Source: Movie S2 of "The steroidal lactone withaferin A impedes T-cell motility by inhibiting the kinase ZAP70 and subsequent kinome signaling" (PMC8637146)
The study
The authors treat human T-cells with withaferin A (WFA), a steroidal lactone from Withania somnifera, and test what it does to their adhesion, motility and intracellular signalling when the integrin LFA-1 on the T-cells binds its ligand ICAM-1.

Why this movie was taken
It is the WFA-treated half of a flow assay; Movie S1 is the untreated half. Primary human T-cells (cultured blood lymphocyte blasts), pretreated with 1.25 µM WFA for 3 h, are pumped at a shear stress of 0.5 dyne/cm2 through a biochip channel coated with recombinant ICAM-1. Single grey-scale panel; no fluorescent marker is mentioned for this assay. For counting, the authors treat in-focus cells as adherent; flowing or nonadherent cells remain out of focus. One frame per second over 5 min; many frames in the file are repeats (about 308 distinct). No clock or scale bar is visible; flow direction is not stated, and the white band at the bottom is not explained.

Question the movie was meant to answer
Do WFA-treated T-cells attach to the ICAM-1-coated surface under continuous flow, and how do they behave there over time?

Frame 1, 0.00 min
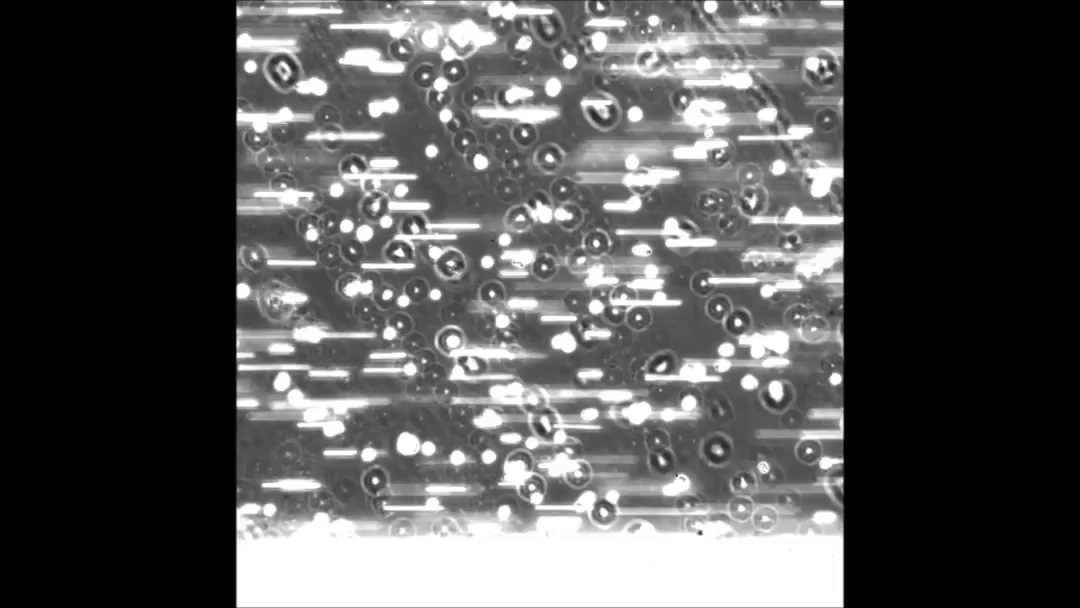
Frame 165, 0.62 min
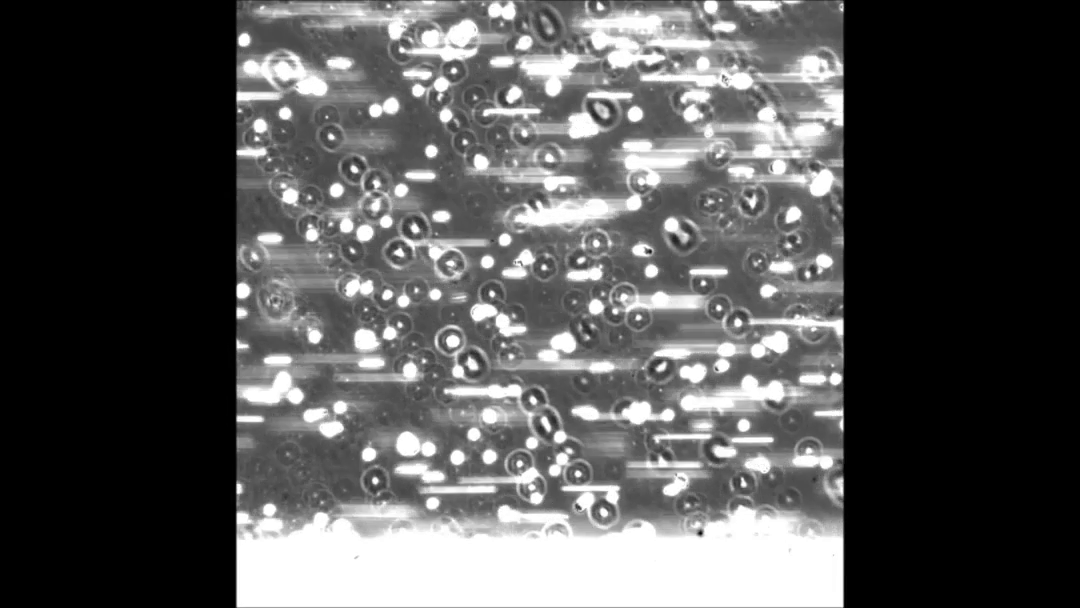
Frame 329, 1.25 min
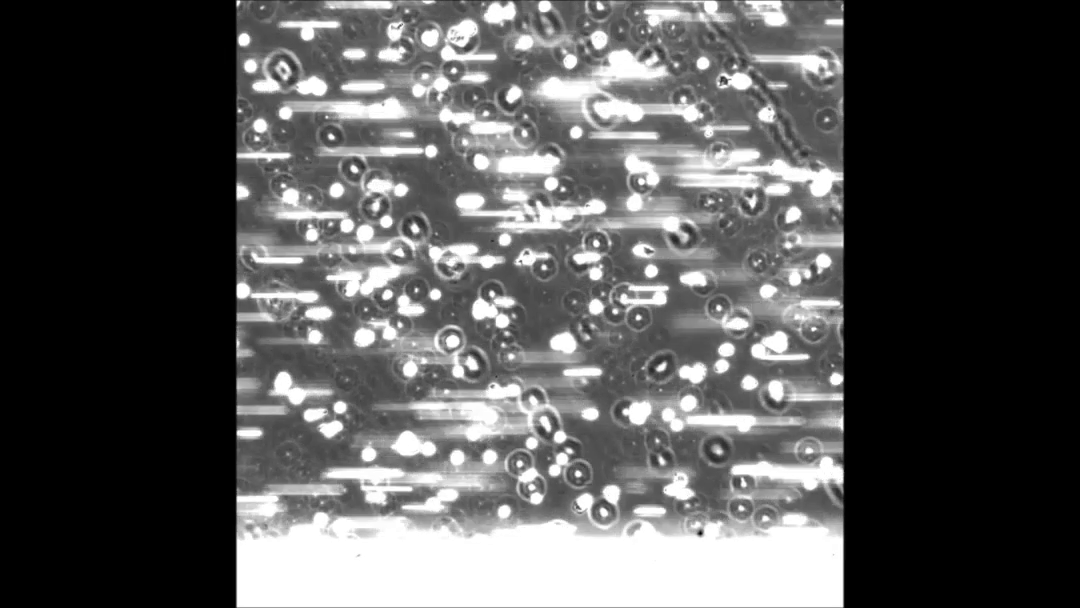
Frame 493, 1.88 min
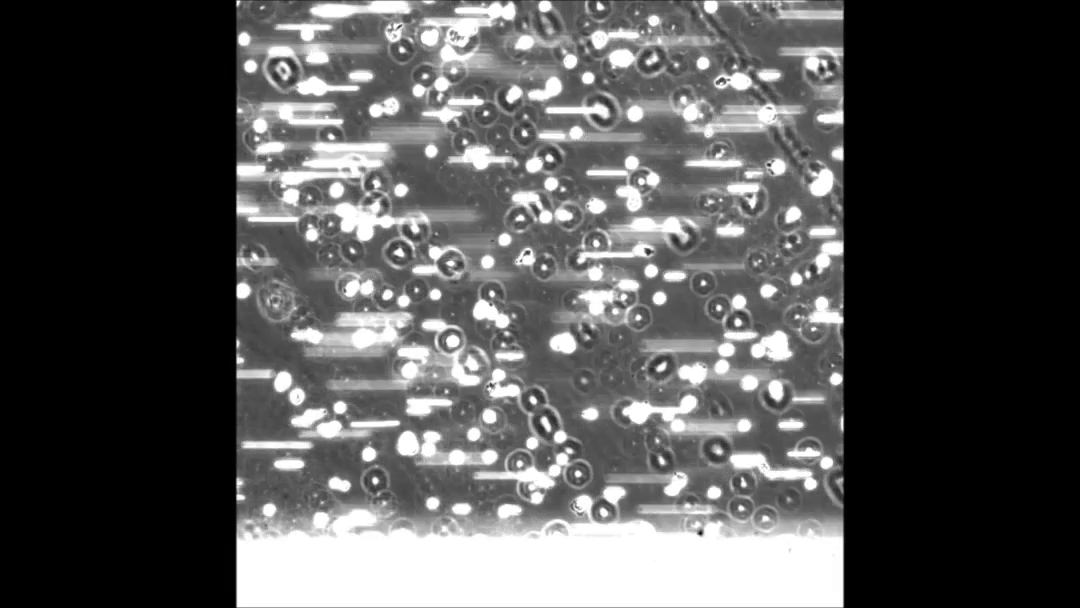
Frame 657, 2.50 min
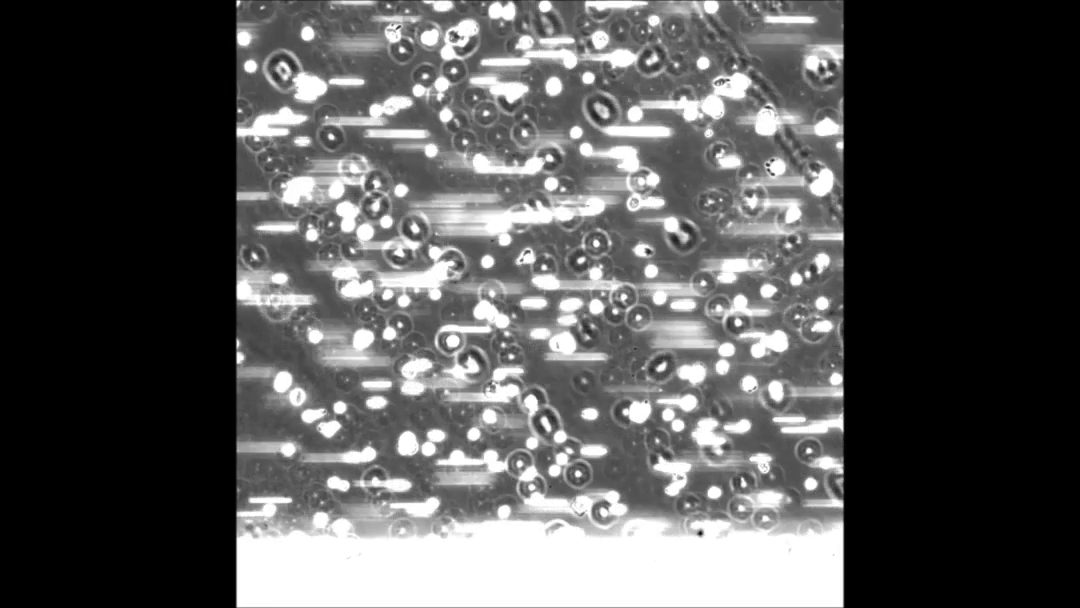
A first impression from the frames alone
WFA-treated cells hold ICAM-1 under flow but mostly fail to flatten: adhesion separates from spreading. Seen in frames: round cells present in the first seconds keep their sites and neighbours to the last live frames. My counts from the notes are 94 of 94 followed cells retained and 4 of 94 losing more than half their central brightness, against 24 of 75 in untreated Movie S1. Established: LFA-1 bonds can resist low drag, whereas spreading needs actin remodelling linked to the integrin. Inference: WFA at this dose spares enough LFA-1 bonds for holding but impairs the cytoskeletal step that follows. Nonspecific sticking, and focus or brightness differences between the two single-field movies, remain alternatives.

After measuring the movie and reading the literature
Drugged T-cells hold on but rarely flatten
In one movie, all 79 followed T-cells treated with withaferin A stayed stuck to an ICAM-1 surface under gentle flow for five minutes and only 4 lost most of their brightness as flattening cells do (40 of 108 untreated); the paper already says the drug spares adhesion but keeps cells round.

What cannot be shown comes first. These are two single-field movies, one treated and one untreated, without LFA-1 block or uncoated surface. So the pixels cannot say that holding is LFA-1-specific, or what stops flattening. The one test that fixes each cell's age, timing it from landing, gave 0 of 14 treated against 8 of 31 untreated flattened at 180 s, but only 3 or 4 of 30 once untreated cells were rendered at the treated movie's exposure, which is no separation.

What is seen is still clear. A caught T-cell is first bright and round in phase contrast; as it flattens its centre goes dark. In the WFA movie 4 of 79 isolated starting cells lost half their central brightness; untreated, 40 of 108 did. Phase-dark objects were about equally common at the start (10 and 13), then rose to 40 untreated but only 12 treated.

None of the 79 treated sites emptied, by a test calibrated on sites known to be bare before a landing, and the weakest untreated sites still held cells. All 20 treated and 40 untreated isolated new arrests lasting 5 s or more also held. Two apparent treated losses fall on the closing frame, which is out of sequence: it resembles the scene near 138 s, and both cells are present one frame earlier. Shorter stops were not measured; a crude count that suggested many was contaminated by streaks.

Exposure inflates the gap. The treated movie has 94% of cell centres clipped, against 21%. Matching apparent cell size lowers the untreated fraction to about 28%, still above 5%; an extreme, poorly matched rendering brings p to 0.08. Cells in one field are not independent replicates.

I put 70% on WFA sparing arrest and reducing flattening. Support for a cause comes from the paper, not the movie: less pMLC-Ser19 and compact round cells on ICAM-1, and failed ZAP70 phosphorylation. Vimentin is untested here.

The paper already says treated cells adhere but stay round, plots lower area and polarity in static wells and equal adhesion in flow, and cites these movies for adhesion. What is left is a per-cell count under flow from one field each. Elsewhere, lowering Lck and ZAP-70 reduces T-cell polarisation more than adhesion, and WFA rounds fibroblasts or blocks myofibroblast spreading. The observation is real, its stated cause is only partly supported, and it is already in print.

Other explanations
1. Saturation alone hides flattening in S2. For: gain cuts S1 from 37% to about 28% and, in landing-timed cells, removes the difference. Against: at matched apparent size 28% vs 5% remains, dark objects stay 6 vs 48, and S2 dark cells are visible. Sole cause about 12%; inflates the effect almost certainly. 
2. Focal plane differs. For: S2 cells are solid blobs; extreme blur and gain bring p to 0.08. Against: S2 dark cells have sharp rims; but Gaussian blur is not a true phase-contrast defocus model. About 10%. 
3. Channel, donor or timing difference. For: one field each; the landing-timed test is inconclusive. Against: phase-dark objects were similar at the start (10 and 13) and then rose only in S1 (12 vs 40). About 15% as a large contributor. 
4. Nonspecific sticking explains holding. For: no blocked or uncoated control. Against: the surface is ICAM-1-Fc, nothing direct in the pixels. About 15%. 
5. Dying cells stay round. Against: unchanged viability in primary T-cells (Fig 1C) and HuT78 (Fig S1). About 5%. 
Rivals overlap and do not sum to one.

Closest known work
Nearest: PMC8637146, the source paper (opened). Same drug, dose, ligand and conclusion; shape was measured static at 30 min. Left as new: only a per-cell count under flow from one field each. 
PMC5584271 (opened in passages): G-CSF lowers Lck and ZAP-70, T-cell polarisation falls strongly (25.7 vs 47.9%), adhesion less (62.6 vs 71.6%); no WFA; no shear assay in the passages read. 
PMC3376126 (passages): WFA makes fibroblasts rounder with vimentin aggregation. 
PMC4506086 (passages): WFA blocks spreading of corneal myofibroblasts. Both differ in cell and substrate. 
PMC6527389, PMC10651737 (abstracts only): T-cells crawl upstream on ICAM-1; background.

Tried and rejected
A crude count of 3-s bright spots gave 837 in S2 and 106 in S1, with 460 and 29 'leaving', suggesting brief tethering with WFA. I judge this to be overlapping streaks: isolated 5-s stationary blobs gave 20 and 40, with no real detachments; but stops under 5 s remain unmeasured. My first empty-site test was uncalibrated and was replaced. Landing-timed flattening does not separate the movies after exposure matching. Arrival numbers (35 and 48) were not compared as biology because crowding and saturation limit detection in S2. Static rings were left out: out of focus and unchanging. The closing S2 frame was rejected as out of sequence.

